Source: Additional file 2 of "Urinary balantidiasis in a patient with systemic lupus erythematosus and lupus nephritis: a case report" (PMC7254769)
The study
The authors describe a 48-year-old Thai woman with leg swelling, heavy protein loss in the urine and clinically suspected systemic lupus erythematosus with lupus nephritis, who was prescribed prednisolone. Her urine was examined repeatedly, by dipstick, by microscopy of fresh sediment and by staining.

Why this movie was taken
It records a direct wet smear of her urine in 0.85% NaCl, unstained and live, by light microscopy at 100X magnification. It is a single panel with no fluorescent marker; contrast comes only from the transmitted light. Routine counts of her urine at different visits list red and white blood cells and, at the first visit, granular casts. The paper does not say which visit this sample came from. No clock or scale bar is visible in the first and last frames, and the frame interval is not stated. The file has 805 frames, of which about 388 are distinct.

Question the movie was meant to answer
What kinds of objects are present in the fresh urine, do any of them move by themselves, and if so, how do they differ in size, shape and movement from the rest?

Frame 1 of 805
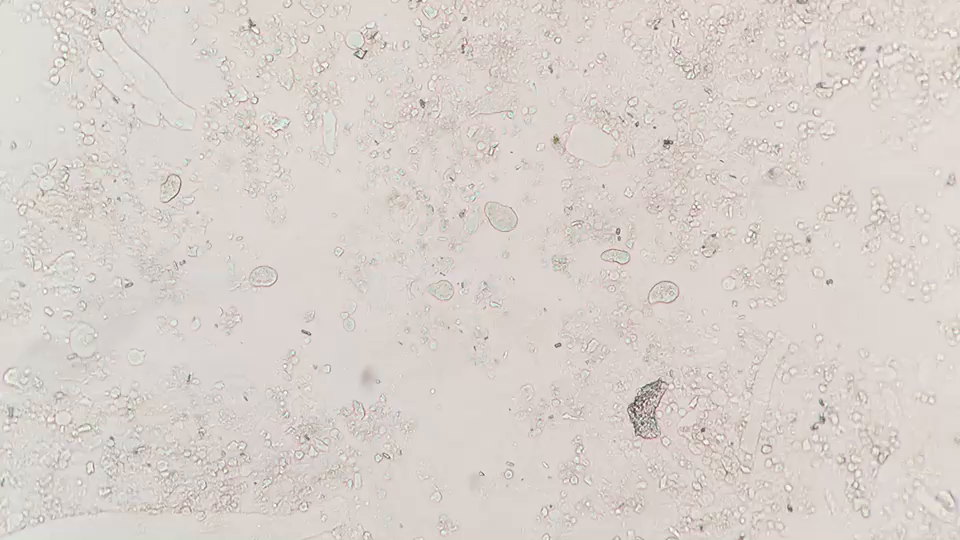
This urine sediment records what has leaked, shed or possibly entered along the urinary tract. A healthy glomerulus holds back blood cells and most protein. In lupus nephritis, immune-complex inflammation damages that filter, so red cells, white cells and protein escape, and protein can gel with uromodulin inside tubules to form casts. Prednisolone dampens this inflammation but also weakens defence against microbes. Live saline mounting preserves motility, so the movie can test whether anything swims under its own power.

The sediment is crowded. Small, pale, rounded bodies of several sizes lie singly and in clumps, probably mostly blood cells, though yeast or degenerating cells cannot be excluded unstained. Long, pale ribbons with nearly parallel edges could be hyaline casts or mucus, and the dense granular fragment could be cast material or debris.

Six larger cells stand apart between the clumps, about three to four times as long as the commonest small bodies. They have crisp outlines, oval, pear or bean shapes, and granular interiors with clear vesicles resembling vacuoles. If the common small bodies are red cells, these are perhaps 20–30 µm long; if only the smallest rimmed discs are red cells, nearer 35–50 µm. Their shape suggests protozoa, possibly ciliates, but epithelial cells remain possible. No cilia are resolved, and one frame cannot show movement or distinguish infection from contamination.

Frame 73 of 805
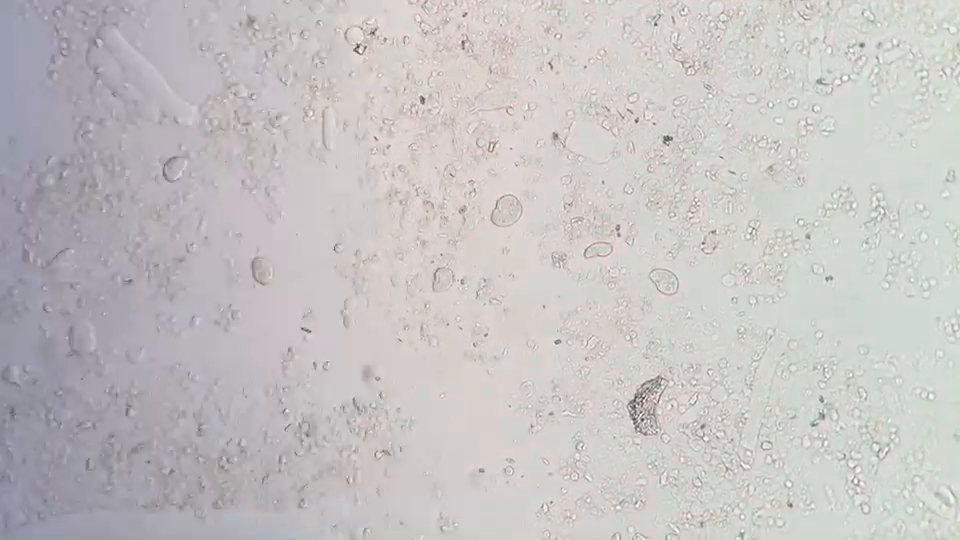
The larger cells are moving by themselves. The leftmost one turns most: its narrow end sweeps anticlockwise through nearly half a turn while the cell shifts about half a body length. The central cell also swings anticlockwise, by about a quarter turn, and the one at the edge of a clear area turns clockwise by as much, almost on the spot. The slender one slides about half a body length another way. The ribbons, clumps and dense granular fragment hold their places. A loose small round body in the open creeps by about a third of a swimmer's length, so there is a weak current, but it cannot send neighbouring cells different ways or turn them in opposite senses.

The central cell goes from a smooth oval to a notched, bean-like profile. It is probably an asymmetric body rolling to show its indented side, though bending cannot be excluded. The changed lighting in the last frame alters relief but does not explain turning already under way before it.

This weakens the epithelial-cell reading. Slow pivoting by firm-edged, kidney-shaped cells fits ciliates, whose cilia would supply thrust, but none are resolved. Two candidates have been reported in human urine: Balantioides coli, with trophozoites near 61 × 51 µm and a rotary motion (PMC5343126), and the free-living Colpoda, kidney-shaped and near 40 × 20 µm (PMC8229052). Some may be held by the slide or debris.

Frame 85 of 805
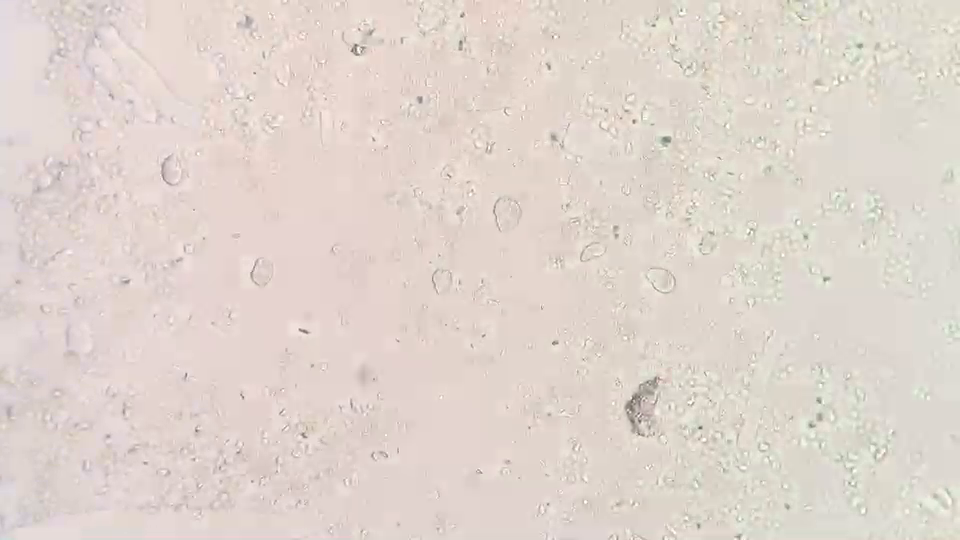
The larger cells keep pivoting and rolling in place, and none makes a clear run. The central cell loses its notch and becomes a smooth, pear-like oval. Because it was also smooth before the notch appeared, the indentation probably comes and goes as a lopsided body rolls, though reversible bending remains possible. The rightmost of the clear ones becomes rounder, and the slender one beside it tilts, while the ribbons and dense granular fragment hold their places. That contrast still favours self-generated turning over flow.

Lighting and focus shift strongly partway through, so faded interiors and altered relief say nothing about the cells' condition. Another oval body, near the slender cell at the edge of a clump, becomes easier to recognise as its outline emerges. It may be one more of the same kind, but the optics alone could have revealed it.

Rolling without travel would suit ciliates held against glass or debris, probably driven by unseen cilia. It does not identify them or show where they entered the sample.

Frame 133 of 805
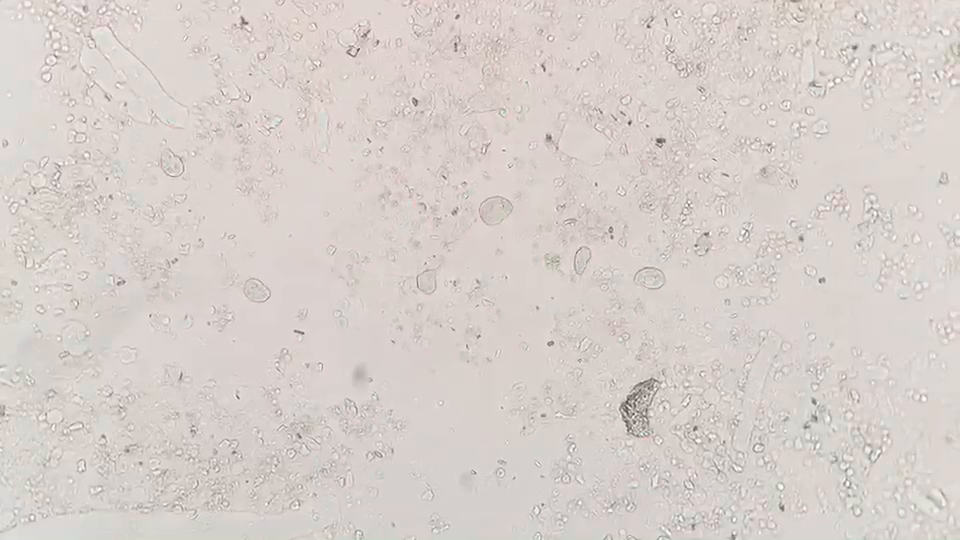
The larger cells keep turning, and they now turn in opposite senses. The central cell swings steadily anticlockwise through about a quarter turn, from upright to lying across. The one in the clear area to its left goes clockwise by a little more, sliding about half a body length. The slender cell tips anticlockwise until it stands nearly upright. Small bodies, ribbons and dense fragment share only a slight common drift, as if the whole slide moved. Neither flow nor stage movement would spin separate cells in opposite directions, so this is the strongest evidence yet for independent propulsion.

The cells turn without abrupt flips or runs, and their outlines stay firm. That fits continuous beating by unresolved cilia on lopsided bodies, probably with contact or crowding limiting travel; amoeboid crawling fits poorly.

A granular oval body beside the rightmost swimmer only drifts with the sediment, so size alone does not mark the motile kind; it may be a host cell or an inactive one.

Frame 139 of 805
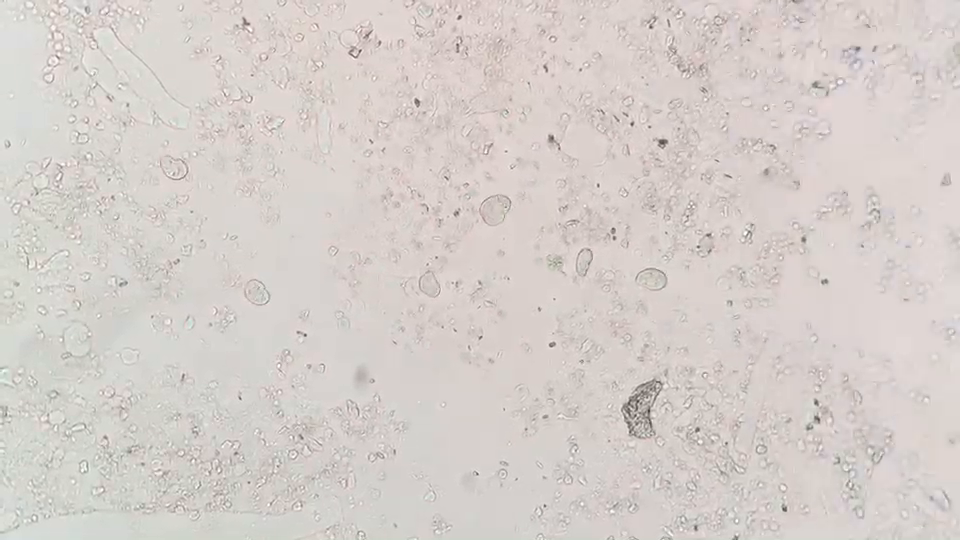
The larger cells continue the slow turning already described, but this interval is short and adds little. The central cell goes from lying across to tilted, as if its anticlockwise swing or roll were carrying on. The one near the left-hand ribbon changes outline slightly and seems to show a shallow indentation at one end. The rightmost swimmer and the slender cell barely change beyond the small drift they share with the dense granular fragment, so they are nearly paused or turning too slowly to detect here. No cell travels. Activity therefore differs between cells, probably through contact with glass or sediment, though unseen differences in ciliary beating are also possible.

Small bodies at the far right fade as the lighting shifts, then partly return in place, so this is not evidence of blood cells lysing.

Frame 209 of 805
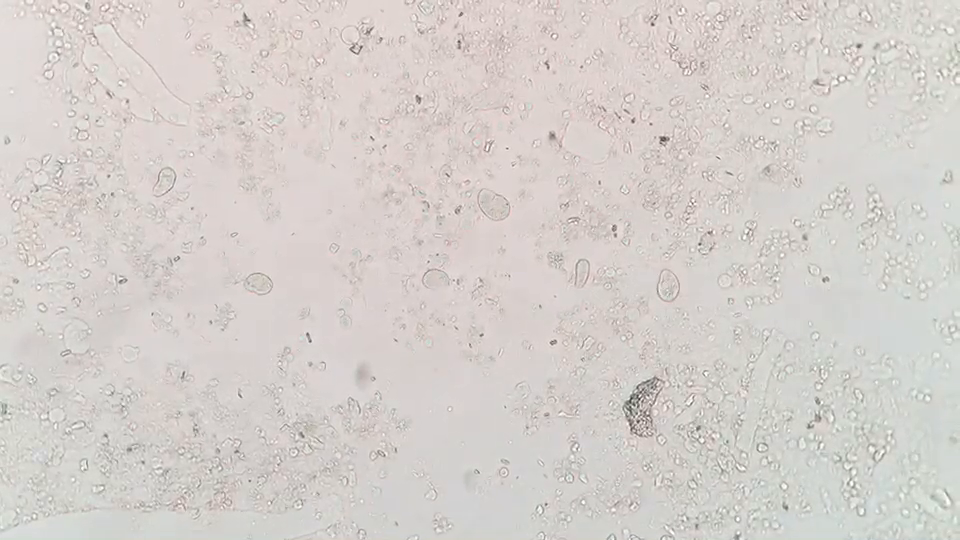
The larger cells keep driving their own rotation, and the rightmost swimmer now shows that a quiet cell can restart. It lies across for most of the interval, then near the end swings clockwise to nearly upright and shifts about half a body length, while the neighbouring dense fragment and small bodies stay put. Its earlier stillness was therefore a pause, not loss of viability, perhaps from temporary contact with glass or sediment or from changed ciliary beating.

The central cell continues anticlockwise through upright to the opposite tilt, while the cell in the clear area turns clockwise until it lies across. Each has kept the sense seen earlier, as a steady drive on a lopsided body would produce. A smaller oval cell below the central one turns about three quarters of a circle anticlockwise, its narrow end passing from up through left and down to the right, so it belongs to the motile group.

The cell near the left-hand ribbon also turns anticlockwise, by about a quarter turn, slides half a body length and now shows a clear kidney-shaped notch. A second indented cell makes this look like a shared body form, which favours a Colpoda-like ciliate, though cilia remain unresolved.

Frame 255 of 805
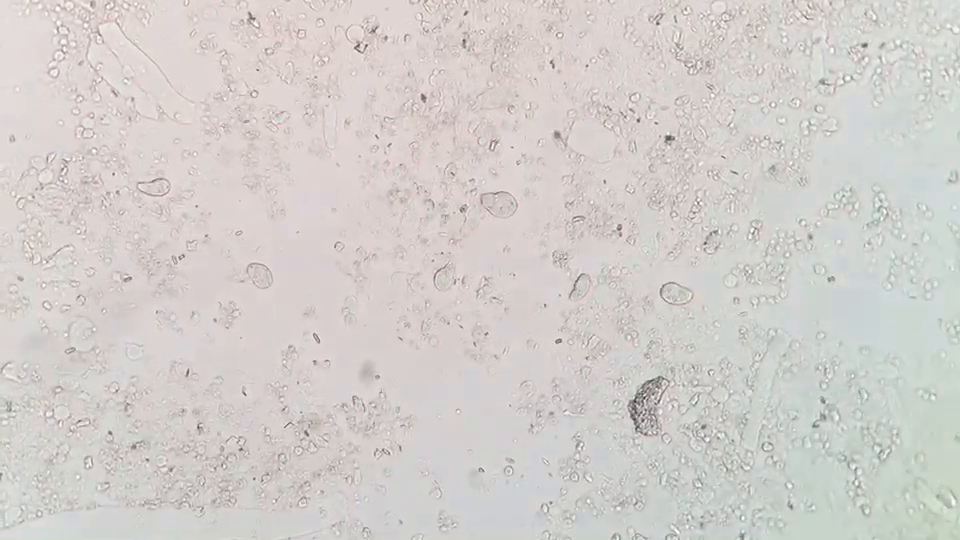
The larger cells now all turn, and two of them also slide. The cell near the left-hand ribbon swings clockwise until it lies across, having turned anticlockwise before, and moves about half a body length toward the clump beside it. The slender cell tips clockwise and slides nearly half a body length, widening into a bean, so its earlier thinness was probably an edge-on view of a flattened body. Loose particles in the open drift another way, so current does not explain these shifts.

The cell in the clear area keeps its clockwise sense. The rightmost swimmer also turns clockwise, from upright to lying across, then nearly settles. The central cell continues anticlockwise, showing its notch as it comes to lie across. The smaller oval below it carries on anticlockwise, from lying across to upright.

Kidney-shaped ciliates rolling and creeping against the glass would explain this, but cilia and a mouth remain unresolved, so Colpoda-like is still an inference.

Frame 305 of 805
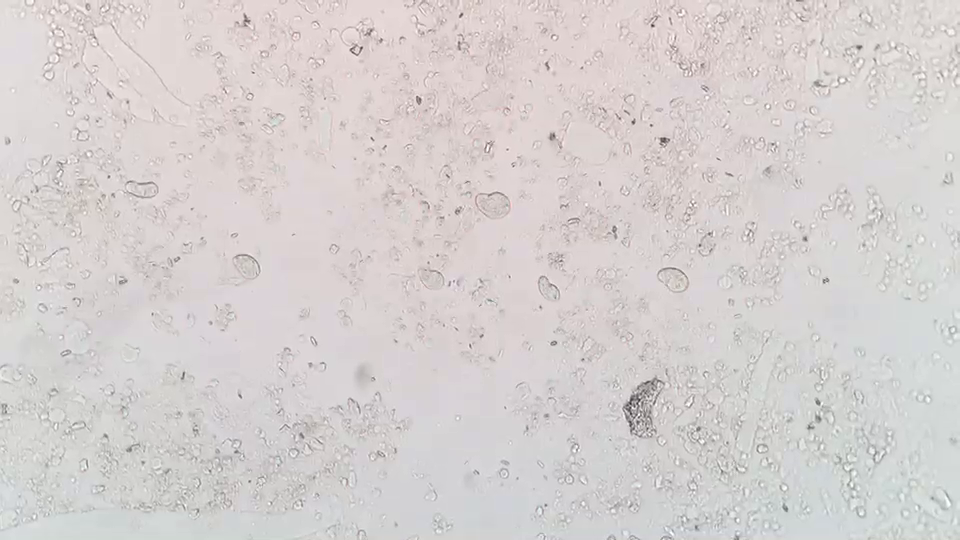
The larger cells keep spinning themselves, and now some clearly travel, while the surrounding sediment shares only a slight drift. The slender cell goes furthest: it slides about a body length along a curved path as it turns clockwise through more than a quarter turn, ending as a distinct bean. It tipped anticlockwise earlier, so the steady sense of turning I described does not hold for every cell. Rolling over, or a change in ciliary beating or contact, could reverse the apparent direction. The cell in the clear area also slides, by about half a body length, with little change of tilt.

The rightmost swimmer looks similarly tilted at both ends of this interval, but it has made roughly a half turn clockwise: gradually upright, then lying across again, with its indentation becoming clear late on. It had nearly settled before, so this is another restart. The smaller oval goes from upright to tilted across.

The central cell's notch fades and returns, partly because focus varies, and the cell barely turns. Recurring bean-shaped profiles again fit Colpoda-like ciliates, with cilia unresolved.

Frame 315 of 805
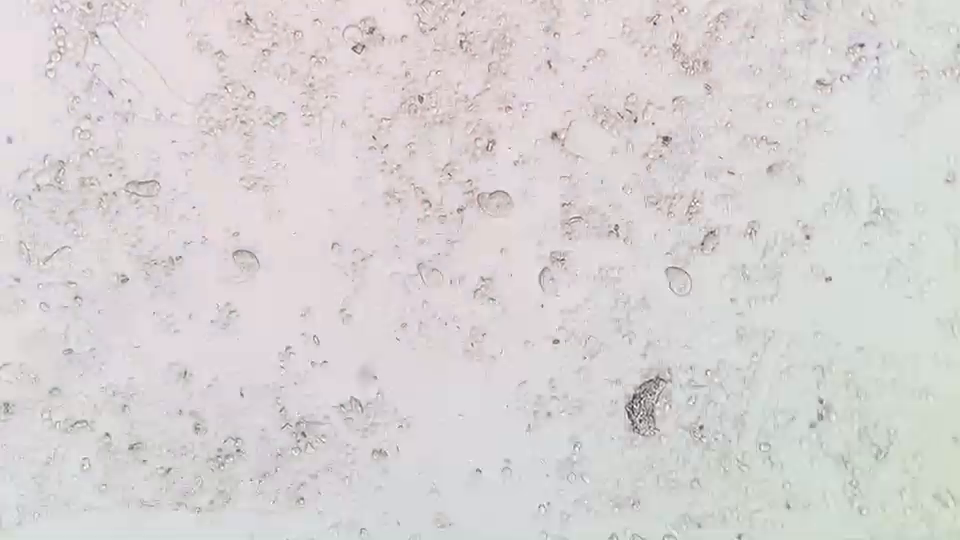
The rightmost swimmer keeps driving its clockwise rotation, going from tilted across to nearly upright while the dense granular fragment and nearby sediment hold their places apart from a slight shared drift. It barely moves before swinging steadily through the rest of the interval, and its notched profile becomes a smooth, egg-shaped oval. Turning and rolling together probably carry the indented side out of profile, as expected if an asymmetric body is driven by cilia that remain unresolved here.

The slender cell beside it also becomes more upright, probably continuing its recent clockwise turn. The central cell, the one near the left-hand ribbon and the one in the clear area nearly hold their orientation, so activity still differs between cells over the same moments. None travels clearly.

Many small bodies and the ribbon edges fade as lighting and image detail change, so this is not evidence of lysis or dissolving casts.

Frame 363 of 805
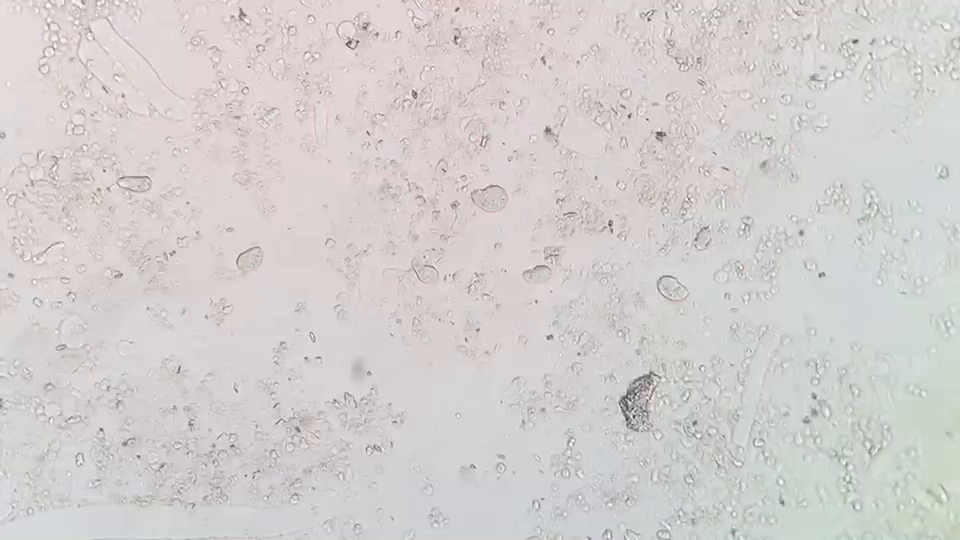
The two neighbouring swimmers turn in opposite senses at the same time, so each is driving its own rotation. The rightmost one makes nearly a half turn clockwise, smoothly, from upright through lying across to tilted the other way. The slender one turns anticlockwise by roughly a quarter turn and widens from a thin crescent to a bean with its notch in profile. Its clockwise turn has therefore reversed again, probably because the flattened body rolls over or its contact or ciliary beating changes.

The cell in the clear area resumes its usual clockwise sense, while the central cell and the one near the left-hand ribbon hold almost the same orientation. The dense granular fragment only shares the small drift.

Clear vesicles stand out inside the rightmost swimmer. They could be food or contractile vacuoles, but no filling-and-emptying cycle can be followed. Colpoda-like ciliates still fit, without resolved cilia. The sharper ribbons and small bodies reflect better focus, not newly formed casts.

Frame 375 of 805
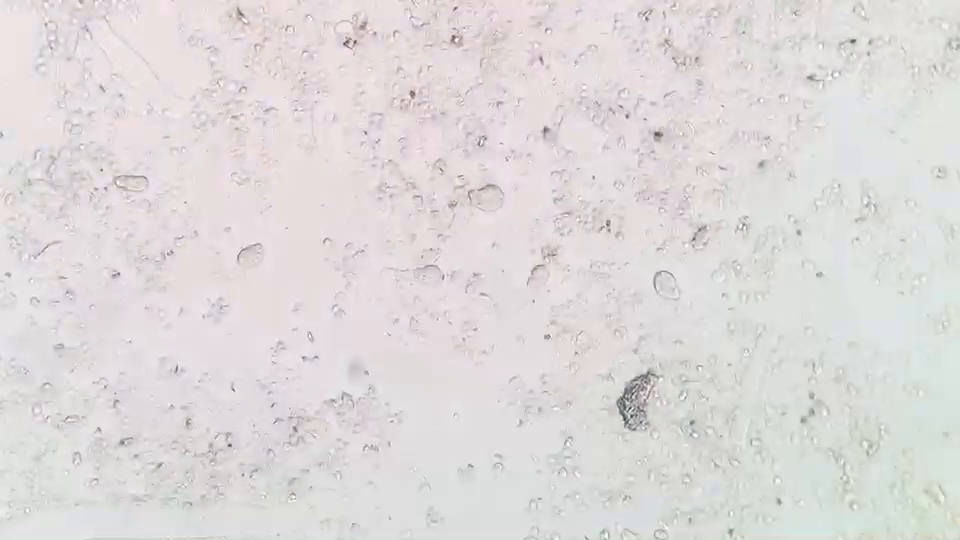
The two neighbouring swimmers keep driving their opposite rotations. The rightmost one turns clockwise by a modest amount, from tilted to nearly upright. The slender one continues anticlockwise until it stands steeply, its bean shape narrowing again, as expected if a flattened, indented body rolls while it turns. The dense granular fragment and nearby sediment share only a slight drift, so the swimmers' thrust still looks independent, probably from cilia too fine to resolve.

The cell near the left-hand ribbon and the one in the clear area hold nearly the same orientation. The central cell stays in place; it looks rounder and its notch is less distinct, but that could be rolling or focus. No cell travels, so contact with glass or sediment remains the likeliest restraint.

Lighting and focus shift strongly midway, so the fading of small bodies, ribbons and the rightmost swimmer's vesicles does not show lysis, dissolving casts or vacuoles emptying.

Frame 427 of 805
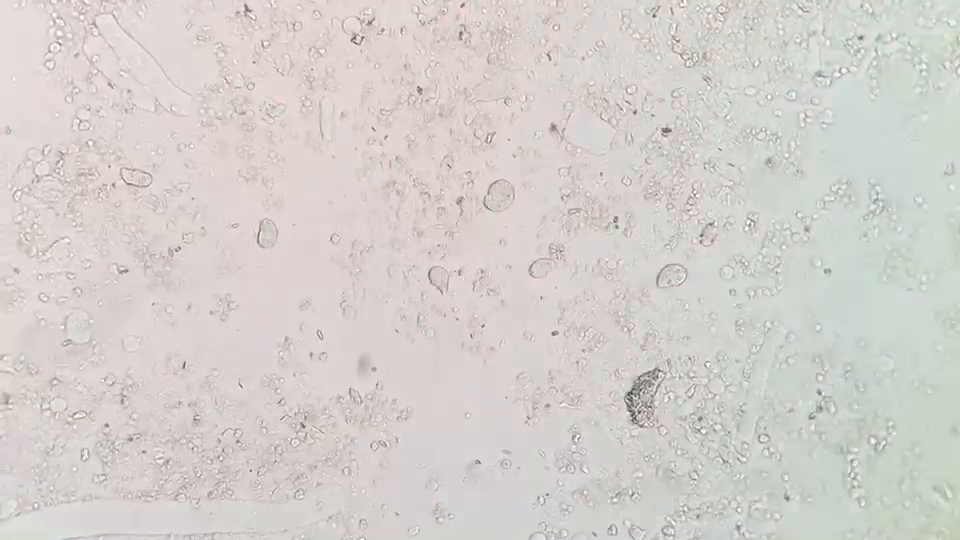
The larger cells keep driving their own rotation, and several turn over the same stretch while the dense granular fragment only shares a small drift. The slender cell turns furthest: it carries on anticlockwise, from a steep tilt through upright and across until it leans the other way, well over a quarter turn with no break in sense. The rightmost swimmer beside it first stays near upright, then swings clockwise through roughly a quarter turn until it lies nearly across, its notch showing briefly midway. The central cell starts late after a long hold, tilting anticlockwise from lying across to about halfway upright.

The cell in the clear area turns anticlockwise against its usual sense, shifting about half a body length beyond the drift. One cell has therefore reversed while its neighbours keep their own senses, probably through rolling, altered contact with glass or changed beating of unresolved cilia. The smaller oval swings from lying across to upright. The granular oval beside the rightmost swimmer still only drifts.

Sharper focus reveals ribbon edges and vesicles again; the vesicles' return supports the view that their fading was optical, not emptying.

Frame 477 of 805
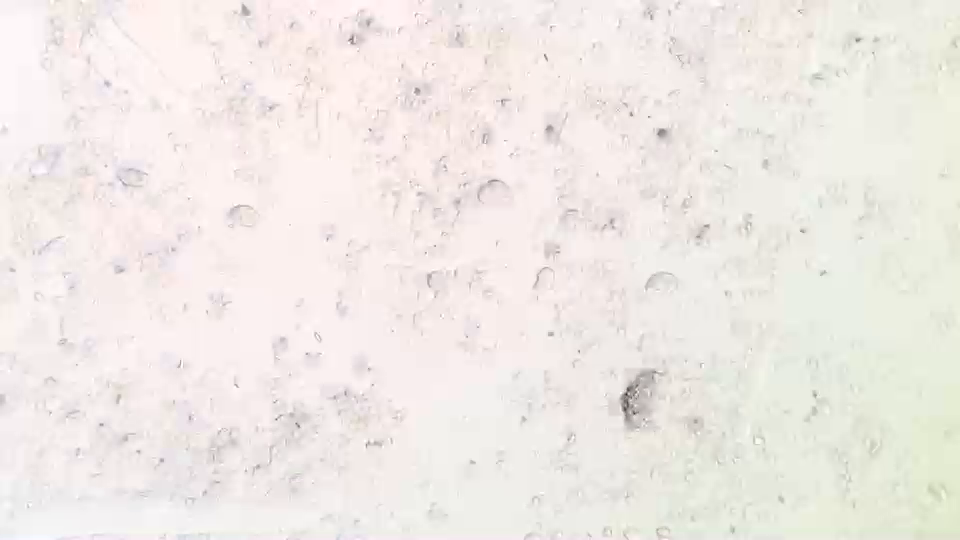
The cell in the clear area keeps driving itself anticlockwise, and this time it also travels. It starts nearly upright, tips steadily through roughly a quarter turn until it lies nearly across, and slides toward its leaning upper end by nearly a body length beyond the slight drift it shares with the dense granular fragment. This confirms the reversal suspected before. Turning coupled to forward glide would fit an asymmetric cell pushed by cilia, still unresolved, that has partly escaped contact with glass.

The slender cell is the fastest rotator, keeping its anticlockwise sense through more than half a turn: from leaning across through upright, across again and on to steep. It slides out by over half a body length and comes back. The central cell also turns anticlockwise, by about a third of a turn, its narrow end sweeping under from one side to the other. The rightmost swimmer stays lying across and the cell near the left-hand ribbon barely changes, so activity remains individual.

The final overexposure erases parts of outlines, so the fading is not lysis.

